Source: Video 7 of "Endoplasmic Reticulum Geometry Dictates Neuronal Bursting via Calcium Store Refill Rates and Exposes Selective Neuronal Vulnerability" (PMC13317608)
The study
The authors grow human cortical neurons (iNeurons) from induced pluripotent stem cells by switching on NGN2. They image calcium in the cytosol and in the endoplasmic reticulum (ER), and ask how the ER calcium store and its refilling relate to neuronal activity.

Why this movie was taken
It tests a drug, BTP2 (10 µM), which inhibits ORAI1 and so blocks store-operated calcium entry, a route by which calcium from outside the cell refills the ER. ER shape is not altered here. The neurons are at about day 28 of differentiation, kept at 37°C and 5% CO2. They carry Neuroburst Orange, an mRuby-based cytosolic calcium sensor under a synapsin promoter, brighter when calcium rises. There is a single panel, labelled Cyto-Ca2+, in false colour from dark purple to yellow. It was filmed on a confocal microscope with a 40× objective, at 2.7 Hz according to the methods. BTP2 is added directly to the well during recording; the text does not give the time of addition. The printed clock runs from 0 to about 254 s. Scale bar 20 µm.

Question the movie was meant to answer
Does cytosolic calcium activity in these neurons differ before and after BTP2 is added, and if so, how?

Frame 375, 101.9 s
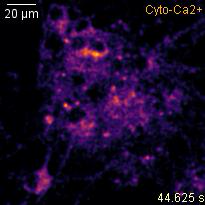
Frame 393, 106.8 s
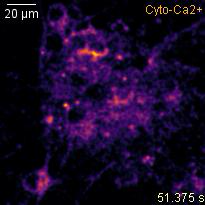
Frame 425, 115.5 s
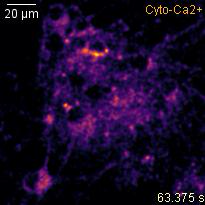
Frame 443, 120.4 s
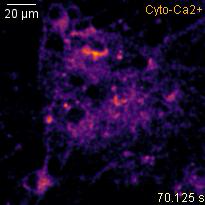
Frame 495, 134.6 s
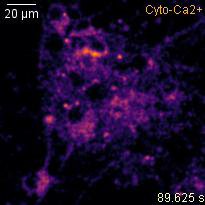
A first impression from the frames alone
Neurites still light up during bursts that nearby somata no longer join. Frames: at 73.875 and 93.375 s the long neurite below the clump and processes from its lower side brighten clearly, while the separate soma stays at rest and the top soma hardly responds or does not. At 73.875 s the crescent cell is also still at rest. Inference: if these are axons of active cells, some spikes still travel through the field, so failure may lie at release, in the postsynaptic response, or in the excitability of the silent somata rather than in axonal conduction. Which soma owns each neurite is unknown, so this could simply be the arbor of a cell that still fires.

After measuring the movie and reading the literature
Active neighbours' neurites outlast a neuron that falls silent
After a drug that blocks calcium refilling was added, one of five measured nerve cells dropped out of the shared bursts in a single step, while thin branches of the culture, including one from a still-active neighbour running past it, kept lighting up.

What could not be tested comes first: no spikes, synaptic currents, ER calcium or glutamate release were recorded in the silent cell, and no second movie shows BTP2 being added. The cause of silence is therefore open, and the pattern rests on one field.

The first reader was right about the pixels. In the fifth post-drug burst 6 of 7 neurite regions light up. The long lower neurite rises 22.0±0.9 and neurite B 19.6±1.5, while the separate soma changes by 0.8±2.8. In the sixth burst 3 of 7 neurite regions clearly respond, including the long one (10.8±0.9); B is only marginal, and both named somata are flat. One correction: in burst 5 the top soma still responds, at about 29% of its burst-2 peak.

The interpretation is only partly supported, because the reader's own refuting condition is largely met. B leaves the lower-left soma, which still fires, and declines with it (rms 0.06, against 0.33 for the silent soma). The long neurite has no visible owner but follows the centre (0.07) and lower-left (0.11) cells. These are most simply arbors of active cells. Neurites are not generally spared: the silent cell's nuclear rim, left and right processes go dark with its soma, though its upward process keeps a small residue (14%).

What survives is narrower. B runs past the silent soma and there still rises 15.6±1.7, so activity passes nearby; contact is not shown. In 1 of 5 somata, the separate one, delay behind the lower-left soma grew to 0.71 and 1.45 s in bursts 3 and 4, then the response fell from 69% to 2% of burst 2. The other four do not show this full sequence; most shrink gradually, as the paper says. Lost recruitment and failure of the cell's own store release fit about equally well.

The paper reports gradual rundown and persisting field potentials; I read the S10 legend but not its plot. It does not, in what I read, describe drop-out of single cells after BTP2. Its 'single-cell' Fig. 4A trace, read by eye, is nearest my whole-field mean, though an unmeasured cell could match.

Without drug, no active area drops out in 2 of 2 usable movies, and neurites can lead somata. The nearest opened work is piecemeal silencing under CNQX (PMC7781611). This is a new case of a known kind. Patch recording of spikes and EPSCs in a cell as it drops out would decide.

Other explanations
1. The cell's own ER release fails while it still spikes (about 40%, not distinguishable here). For: the paper says field potentials and burst frequency persist under BTP2 (Fig. S10) and bursts need IP3 receptors and mGluRs; store release can also show growing latency and sudden loss (inference). Against: almost no residual rise, although spikes should admit some calcium; sensor sensitivity is unknown.
2. Neurites resist store loss as a compartment (about 10% as main cause). Against: the silent cell's own processes fall silent or nearly so, and B falls with its soma. For: the upward process keeps 14%.
3. Focus, bleaching, display artefact (under 5%). Against: stable registration, resting level of the separate soma about constant after drug, neighbours responding in the same frames. Black level changes between pre- and post-drug segments, so amplitudes were compared only after drug.
4. General loss of axonal conduction (under 10%). Against: A and B light along their visible length. The silent cell's unseen inputs are untested, and these neurites are not proven axons.
5. Off-target BTP2 action or effects of adding liquid: no vehicle movie, not separable.

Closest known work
Nearest opened: PMC7781611. Rising CNQX doses weaken excitatory synapses in cultured cortical networks until firing stops, described as percolation-like silencing. Same: activity falls away piecemeal as coupling weakens. Different: synaptic blocker; no neurites and no delay before drop-out in the passages read. Left as new: one BTP2-treated human neuron joining late, then lost in one step with nearly all its visible processes while a neighbour's neurite beside it stays active.
PMC13317608 (source, opened): same movie; gradual rundown and persisting field potentials; not the cell-by-cell pattern.
PMC6927941 (opened): SKF96365 nearly abolishes slow calcium oscillations in striatal neurons; somata, TTX present, not network bursts.
PMC13602489 (review, opened): STIM1 may affect release indirectly through ER calcium; cites de Juan-Sanz 2017 (not opened).
PMC4408853 (review, opened): store-operated entry governs spontaneous release and short-term plasticity; no burst drop-out.
PMC6664352 (abstract only): calcium signals in soma, axon and dendrite.

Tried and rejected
Measurements against a general drop-out rule: only 1 of 5 somata drops in one step from a large response after a steadily growing delay. The top soma declines gradually (0.64, 0.29, 0.04 in bursts 4-6), late (0.99 s) only in its last response. The crescent falls 0.64 to 0.07 between bursts 6 and 7 without a steady delay (-1.01, 0.09, -0.21, 0.47, 0.41 s). Centre and lower-left somata decline gradually. Not all neurites persist: right neurite 2 (rms 0.08) and left-edge neurite (0.12) decline like the top soma.
Rejected: saturation, drift and black level as the cause; neurites as generally resistant. Videos 1, 2 and 5 are low-magnification and unusable for single neurites. In Video 3, RTN3a regions rise 10-22 units against 24-34 around them; overlap prevents a clean passing-neurite test. Burst 1 was excluded from delays because the clip starts at its onset.

